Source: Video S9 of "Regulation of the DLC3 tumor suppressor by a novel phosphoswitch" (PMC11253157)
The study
DLC3 is a GTPase-activating protein that switches off Rho GTPases. The authors study, in human MCF7 breast cancer cells, how DLC3 binds to membranes and whether it takes part in cell division.

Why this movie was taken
It belongs to a pair comparing a control with DLC3-depleted cells. By file order this should be the control: MCF7 cells stably expressing the biosensor GFP-AHPH (derived from anillin, binds active, GTP-bound Rho), transfected with control siRNA and filmed 72 h later. The frames do not print the siRNA, so the DLC3-depleted partner (Video S10, same layout) cannot be fully excluded. One representative division is shown, with neighbouring cells around it. Left panel: GFP-AHPH alone (green). Right panel: merge of GFP-AHPH with SPY555-tubulin (red, microtubules; used by the authors to recognise the midbody) and SPY650-DNA (blue). Live spinning disk microscopy. Clock is hh:mm, from 00:00 to 03:30 over 43 frames, so about 5 min per frame. Scale bar 10 µm.

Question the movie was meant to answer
Where in the cell is the active Rho sensor signal during division, and does its place, extent or brightness change over time?

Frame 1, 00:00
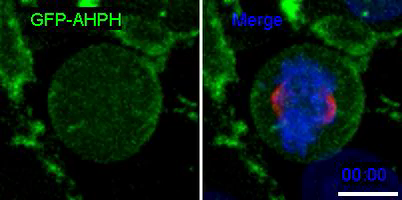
A human MCF7 cell is preparing to divide. Division depends on the small GTPase Rho, which is switched on by GEFs and off by GAPs such as DLC3. In animal cells generally, the spindle directs the GEF Ect2 to the equatorial membrane after anaphase onset. Active RhoA there drives formin-dependent actin assembly and myosin II contraction, so a ring closes the cell down to a midbody bridge, which is later cut. GFP-AHPH binds GTP-bound Rho, so its local enrichment reports where Rho is active. The movie asks where that zone appears and how long it lasts, presumably in the control against which loss of DLC3 will be judged.

The cell is probably in metaphase or at the very onset of anaphase. It has rounded to about 19 µm, and its spindle is bipolar, with tubulin concentrated at two poles about 9 µm apart, flanking condensed chromosomes that fill the space between them. The chromosome mass is broad along the spindle axis and thinner in its centre, so it is either a tilted plate or sister sets just beginning to part; this frame alone cannot tell. AHPH is mostly diffuse in the cytoplasm with only a faint, uneven cortical rim, so no equatorial Rho zone exists yet. Neighbouring cells carry much stronger sensor signal along their edges, though expression level and cell shape may contribute to that difference.

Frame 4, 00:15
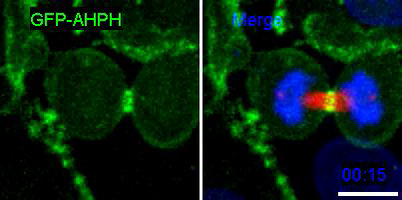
The cell has gone through anaphase and most of furrow ingression in 15 minutes, with active Rho gathering at the equator. By 00:05 the chromosomes had split into two sets, and AHPH was only slightly raised along the long flanks of the cell. By 00:10 it was concentrated in the furrow, and the neck had narrowed from about 18 to 8 µm; it is now a band about 4–5 µm across, while the rest of the cortex stays dim.

Tubulin has largely shifted from the poles to a dense bundle between the chromosome masses, with AHPH crossing its middle. In animal cells, centralspindlin on such midzone microtubules activates Ect2, and GAP activity probably helps keep the zone narrow. Membrane crowding in the neck may add to the brightness, but the polar cortex shows no matching rise.

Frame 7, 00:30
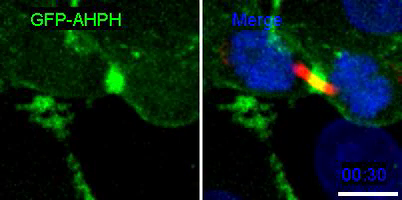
The daughters have moved from furrowing to an early intercellular bridge, and active Rho has persisted there rather than switching off as constriction slows. The tubulin bundle thins from about 3.5 to 2 µm while staying about 8 µm long, so the narrowing ring has probably packed midzone microtubules into a midbody precursor. AHPH brightens sharply by 00:20, then forms a compact patch that bulges beyond both sides of the bundle, as expected if the sensor sits on the surrounding membrane. Continued Ect2 activity could sustain it, though membrane folding may contribute, and the patch looks saturated, so later gains in brightness cannot be judged.

The cells are also leaving mitosis. Their chromatin swells and dims as it decondenses, and the rounded daughters spread. The gap beside the bridge at 00:20 is gone by 00:25, leaving a faint AHPH-lined boundary, probably a new contact. The bridge tilts as they shift. Tubulin remains continuous on both sides of the AHPH patch, with no sign of abscission.

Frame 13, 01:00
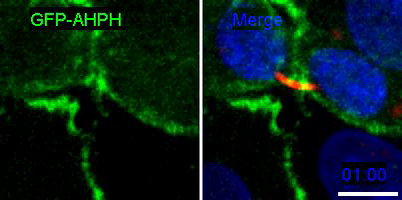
Active Rho at the bridge is now declining and splitting in two, while the bridge matures but stays connected. The AHPH patch still covers about 8–10 µm² at 00:40–00:45, loosening into two lobes, then shrinks to about 2 µm² by 00:50. From 00:55 two small foci about 2.5–3 µm apart straddle the middle of the tubulin bundle, whose ends are much dimmer. In mammalian cells, anillin and septins can form two rings flanking the midbody (PMC8600141), so the foci may mark such rings. Anillin's C-terminal half binds septins and PI(4,5)P2 as well as Rho (PMC8600141), so these small foci need not report Rho alone.

The free cortex of one daughter gains AHPH and neighbouring edges stay bright, so bleaching is an unlikely cause of the decline, though a focus shift or membrane unfolding could contribute. Probably Ect2 input falls after mitotic exit while GAPs inactivate much of the remaining Rho; this movie cannot tell whether DLC3 is one of them.

The tubulin bundle thins from about 2 to just over 1 µm and shortens slightly, to about 7 µm, as the daughters reposition, suggesting further compaction or loss of microtubules. It remains unbroken, so abscission has not occurred. The chromatin forms smooth, oval nuclei, consistent with rebuilt nuclear envelopes. The AHPH-lined boundary between the daughters persists, supporting a new contact, and the brighter free cortex probably reflects interphase Rho activity during spreading.

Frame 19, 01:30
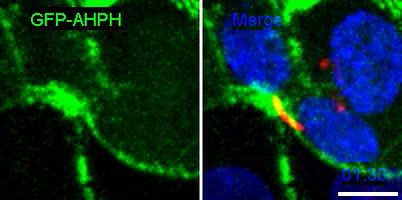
The daughters remain joined by a stable midbody bridge that keeps a small part of its AHPH. The tubulin bundle stays unbroken, about 7 µm long and just over 1 µm thick, while swinging to a steeper angle as the daughters reposition. From 01:05 to 01:25 the two AHPH foci keep their places on either side of its middle, and sensor on the bundle is about twice as bright as just beside it. Some Rho therefore probably stays active on the bridge membrane, although the free cell edge runs along it and contributes to the overlap.

The strong AHPH rise beside the bridge has another likely source. A neighbour's already bright edge moves toward the daughters, narrows the intervening gap by 01:15–01:20, and merges with their border by 01:25, leaving an intense patch at 01:30 that hides one of the foci. Local Rho activity is probably supporting actomyosin remodelling as this contact forms, but two apposed, folded membranes would also brighten the sensor signal.

A neighbouring cell is entering prophase. Between 01:20 and 01:30 its chromatin brightens by nearly half, more than that of the daughter beside it, while two tubulin foci, probably separating centrosomes, appear along its still smooth nucleus. Continuous tubulin gives no evidence of abscission in the older bridge.

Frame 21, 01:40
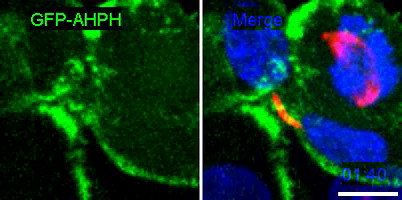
A neighbouring cell passes into prometaphase beside the still-connected daughters. At 01:30 two tubulin foci, probably separated centrosomes, flank its smooth nucleus. By 01:35 a spindle joins them and the chromatin edge is ragged, so the nuclear envelope has broken down within about five minutes. By 01:40 the poles are about 12 µm apart, and chromosomes surround a clearer spindle interior, resembling the prometaphase ring described in other human cells. AHPH shows no equatorial zone here, as expected before anaphase.

The adjacent daughter's nucleus flattens and shifts away, probably pushed as the mitotic cell rounds.

The intense contact patch splits into a bright edge and looser strands with a ring-like structure, suggesting remodelled membrane folds or vesicles. AHPH over the bridge falls with it, so edge overlap supplied much of the rise, but two foci remain on either side of the bundle's middle. They may be a residual midbody pool, although nearby membrane is nearly as bright. The unbroken tubulin bundle, just under 8 µm long, gives no sign of abscission.

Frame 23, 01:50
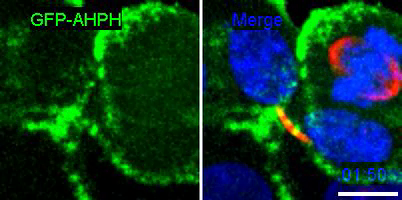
The neighbouring cell is progressing through prometaphase, turning its spindle and gathering chromosomes between the poles. Its tubulin-rich poles stay about 11 µm apart but broaden into opposed caps, and their axis turns by roughly 30°. Much of the open chromosome ring has become a broad band across that axis, suggesting congression, though the band is still too thick and uneven to call metaphase. AHPH remains low inside this cell and forms no equatorial zone, consistent with Rho activation there awaiting anaphase.

A bright AHPH crescent lengthens along the rounded upper border as a gap opens to the cell above. Rho-driven tension probably helps this edge retract, although folded membrane could also brighten it. The adjacent daughter's nucleus becomes rounder, so its earlier flattening was at least partly reversible.

The ring-like strands beside the bridge collapse into a compact, branched contact. The tubulin bundle stays unbroken at 7–8 µm, with a small AHPH spot near its middle: possibly residual midbody Rho, or overlapping membrane.

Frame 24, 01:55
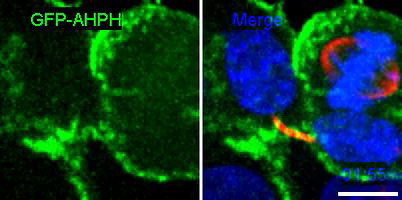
The neighbouring cell moves into late prometaphase. Its chromosomes draw into a more continuous band across the spindle, which keeps nearly the same axis, with poles about 11–12 µm apart. The band is still about 5 µm thick and irregular, so congression is probably incomplete. AHPH's bright crescent becomes thinner and more even along the rounded cortex, with puncta beneath it, suggesting that folded membrane smooths out as the edge settles.

A faint AHPH line now runs inward between this cell's chromosomes and the adjacent daughter's nucleus. It is probably their shared boundary coming into view. With no chromosome separation, it should not be read as an early furrow.

The older bridge remains unbroken at about 8 µm, but pivots toward a shallower angle as the daughters shift, and the bright branched contact pulls away from its upper end. AHPH lies at several places along the tubulin: patches near the ends match neighbouring edges, while two sit on either side of its middle, as in earlier frames. That lasting central pair is compatible with a weak residual midbody pool, although the cleft edge beneath the bundle adds to it.

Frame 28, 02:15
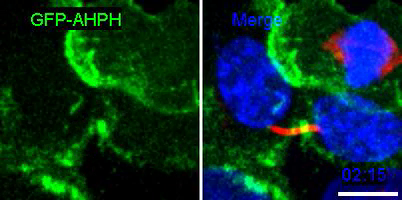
The neighbouring mitotic cell is completing chromosome alignment. Its ragged chromosome band becomes more upright between 02:00 and 02:10 and is a compact block by 02:15, while the broad tubulin caps give way to tapered poles about 12–13 µm apart and the spindle axis turns by roughly another 20°. This suggests a metaphase plate, though its apparent thickness of 7 µm probably means the spindle is tilted. The chromosomes have not separated, and AHPH forms no equatorial zone.

The cell's border sharpens into a continuous AHPH curve between its chromosomes and the nearest daughter's nucleus, supporting the shared-boundary reading. Between 02:10 and 02:15 a bright crescent abruptly shifts over the other daughter's nucleus. The mitotic cell may have bulged over this daughter, but an edge of the cell above or a height change would look similar. The crescent faces a spindle pole, so it is not a cytokinetic zone.

The older bridge swings nearly level, unbroken at about 8–8.5 µm. As edge signal clears from its ends, the two AHPH foci remain on either side of its middle while the outer parts of the tubulin are nearly sensor-free. The foci keep their places on the bundle as it pivots, which favours residual midbody signal, but the brighter one also meets the adjoining cleft, so cell-edge membrane still contributes.

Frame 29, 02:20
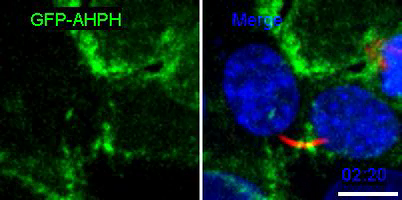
The neighbouring mitotic cell moves away from the daughters within five minutes, exposing a boundary that was hidden before. Its visible spindle pole and chromosome mass shift together by about 7 µm, so this is whole-cell or whole-spindle displacement, not chromosome separation. Much of the spindle now lies out of view, so metaphase cannot be told from early anaphase. An AHPH-lined edge appears close to the pole, with a small gap where it meets the daughter and the cell above. The bright crescent stays near the other daughter while the spindle leaves, so it is probably not a bulge of the mitotic cell; it may line the cell above, the daughter's own border, or both.

The adjacent daughter's nucleus rounds up toward the vacated space, consistent with relief from compression. The two daughter nuclei draw closer, and the bridge, still unbroken at about 8 µm, bows into a shallow curve, perhaps from slackening. Tubulin, DNA and AHPH all look slightly dimmer here, so a small focus change may contribute. AHPH still marks two places near the bundle's middle, the brighter one continuous with a strand along the daughters' boundary, so contact membrane and a residual midbody pool both contribute plausibly.

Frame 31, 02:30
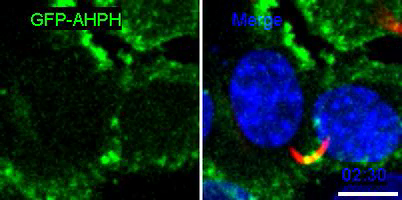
The daughters are losing contact with the cells above, and their bridge bends rather than breaks. Gaps open along the upper border by 02:25 and widen by 02:30, splitting the bright AHPH contact. One strip stays beside the daughter's nucleus while another lines the retreating side, so membrane on both sides had formed the crescent. Rho-driven contractility probably helps these edges retract, though folded membrane also raises the signal. A small AHPH patch left between them may be a remnant of the contact.

The bridge's ends draw from about 8 to 6.5 µm apart, but its tubulin contour does not shorten, staying at 8–9 µm. It bows into a U, consistent with compression of a stiff microtubule bundle as the daughters shift, without abscission. Two AHPH foci, now less than 2 µm apart, follow its middle through the bend and are well above the surrounding signal, which strengthens the case for residual midbody Rho, although the contact strand still meets them.

The mitotic neighbour's chromosomes leave view, so its anaphase cannot be judged.

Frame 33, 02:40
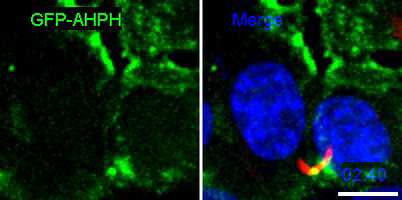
The bridge is being folded further but not cut, and its AHPH signal separates into two sources. The paired daughters move down together by about 2 µm and the tubulin bundle goes with them. Its ends draw from about 6 to 5.5 µm apart, and the smooth U tightens into a lopsided hook with a contour still near 7.5–8 µm. An unbroken bundle that buckles rather than shortens is probably slack under compression as the daughters shift.

A compact AHPH spot stays at the bend throughout, while the beaded strand along the daughters' boundary fades to a thin line by 02:40. This modestly strengthens the case for residual midbody Rho. The brighter, growing patch lies beside the bundle rather than on it, so it more likely marks adjacent or folded cell-edge membrane.

The scalloped retracting edge straightens, consistent with cortical tension or unfolding. The supposed contact remnant becomes a branched edge continuous with the neighbouring border, so it was probably never isolated.

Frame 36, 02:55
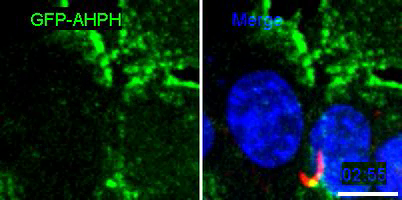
The bridge stays uncut, and its compact AHPH spot now outlasts the brighter signal beside it. That neighbouring patch loosens into crossed strands by 02:45 and is much reduced by 02:55, as expected of remodelling cell-edge membrane. The spot keeps its place on the bend of the tubulin bundle, further strengthening the case for a small residual pool of active Rho at the midbody, though folded bridge membrane could still contribute.

The bundle becomes a J, its ends drawing from nearly 6 to 5 µm apart while its contour stays near 7.5–8 µm. The longer limb turns upright as the adjacent daughter's nucleus narrows from about 12 to 10 µm, mostly between 02:45 and 02:50. Another nucleus approaches its far side, so crowding is a likely cause, though nuclear rotation could contribute.

Above the daughters, the facing edges become beaded, and by 02:55 an AHPH-rich strand spans the cleft. The cells are probably re-establishing contact there, reversing part of the earlier retraction.

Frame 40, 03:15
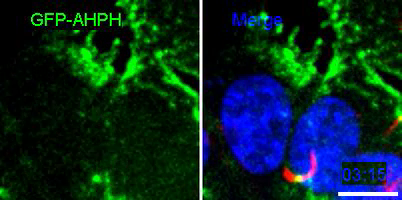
The daughters remain uncut more than three hours after anaphase, with a small active-Rho signal persisting at the bridge. The tubulin bundle travels about 2 µm with both nuclei and stays continuous. Its J opens into a broader U by 03:15, its ends moving from about 5 to nearly 6 µm apart and its contour reaching about 8.5–9 µm, so the folding is partly reversible. The adjacent nucleus widens again, to nearly 11 µm, and the two nuclei meet in projection, consistent with shifting compression. AHPH keeps its compact spot about a third of the way along the bundle, with a weaker second focus fading, while the boundary strand nearly disappears; this favours residual midbody Rho over contact membrane.

A second tubulin bundle enters from the mitotic neighbour's side at 03:05–03:10, and by 03:15 meets an AHPH focus at a cell border. It may be that cell's midbody bridge, but its division was not seen.

The contact proposed above the daughters at 02:55 was short-lived: beaded strands still nearly span the cleft at 03:00–03:05, and it is open again by 03:10. AHPH-rich fingers extend into it, probably retraction fibres or exploratory protrusions, while its lower edges converge.

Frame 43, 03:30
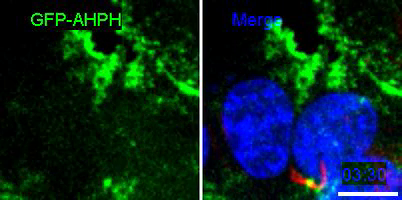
The movie ends with the daughters still joined, more than three hours after anaphase. Their tubulin bundle shows no clear break. It is now about 9 µm along its contour, its longest since the furrow closed, with ends about 5 µm apart, and it looks somewhat dimmer and thinner, which could be early microtubule loss or a focus shift. The bundle sharpens toward a V, but the AHPH spot is not at the sharpest bend: it keeps its place about a third of the way along the bundle, nearly 2 µm from the bend, while moving with the bridge by nearly 2 µm. A signal tied to the bundle rather than the crease supports a small pool of active Rho at the midbody, far less extensive than its furrow peak, although patchy sensor signal at nearby cell edges still partly merges with it.

The adjacent daughter's nucleus widens from about 11 to 13 µm, consistent with continued spreading and relief from crowding as the overlapping nucleus below recedes.

The second tubulin bundle loses its AHPH focus by 03:25 and leaves view by 03:30, so its midbody identity remains unproven, as does whether it was cut.

Above, the AHPH-rich fingers largely disappear by 03:25, leaving a thick, concave edge. Rho-driven contractility has probably drawn them in, though folded membrane may add brightness.

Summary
Cytokinesis depends on Rho being switched on at the right place and time. In animal cells generally, the anaphase spindle recruits the GEF Ect2 to the equator, Rho-GTP drives actomyosin constriction, and GAPs limit the zone. Here the rounded MCF7 cell starts with diffuse AHPH and only a faint cortical rim (00:00). Chromosomes separate by 00:05, and AHPH concentrates in the furrow at 00:10–00:15 while the polar cortex stays dim. By 00:20–00:40 it forms a compact patch around the thinning tubulin bundle, then loosens and falls by 00:45–00:50 as nuclei re-form and the daughters spread. From 00:55 two small AHPH foci flank the middle of the bundle.

The bridge then persists, bending with the daughters and lengthening from about 7 µm (01:00) to 9 µm (03:30). Neighbouring edges and contacts brighten and remodel around it, and a neighbour enters mitosis at about 01:30–01:35, though its anaphase is not seen. The central foci are followed on the bundle through most frames, drawing closer by 02:25–02:45 and leaving one dominant spot until 03:30, with no visible abscission.

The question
The movie answers clearly for the main phase: the active-Rho sensor goes from diffuse (00:00), to an equatorial band (00:10–00:15), to a bright bridge patch (00:20–00:45), then shrinks sharply by 00:50.

It also shows that sensor is not lost from the bridge: foci at fixed places on the bundle stay above the surrounding signal, except where bright contacts confuse them at 01:30–01:40. They probably report residual midbody Rho, though folded membrane, or septin and PI(4,5)P2 binding by the anillin-derived sensor, may contribute. Peak brightness is saturated, so the true size of the fall is unknown. The partner movie shows the same sequence, with its patch lasting roughly ten minutes longer after anaphase and no cut either. One division of each cannot show whether DLC3 shapes this timing; that needs many cells.

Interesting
1. The bridge buckles into a U, J and V without shortening (02:20–03:30), yet is not cut for 70 minutes. In HeLa cells, pulling delays abscission, and cells push their bridge slack about 10–15 minutes before the cut (PMC9730121). If this bridge is slack too, low tension alone was not enough here; the bending is clear, the mechanics are not. Laser-cutting it and measuring recoil would test tension.

2. AHPH resolves into two foci astride the midbody (00:55 to about 02:45), then one dominant spot that stays on the bundle even when the sharpest bend forms nearly 2 µm away (03:30). Anillin–septin double rings flank the midbody in other mammalian cells (PMC8600141), so these foci may mark the same site. A septin marker, a membrane marker, a Rho-binding-dead AHPH and late, acute Rho inhibition would separate Rho activity from septin binding and folding, with an ESCRT-III marker to time abscission.

3. A daughter's nucleus flattens as the neighbour rounds for mitosis (01:40) and becomes rounder by 01:50, and again when the neighbour moves away (02:20). Mitotic rounding may thus load nearby cells and their bridges. The timing partly supports this, but nuclear rotation could contribute. Three-dimensional imaging while blocking the neighbour's rounding would test it.

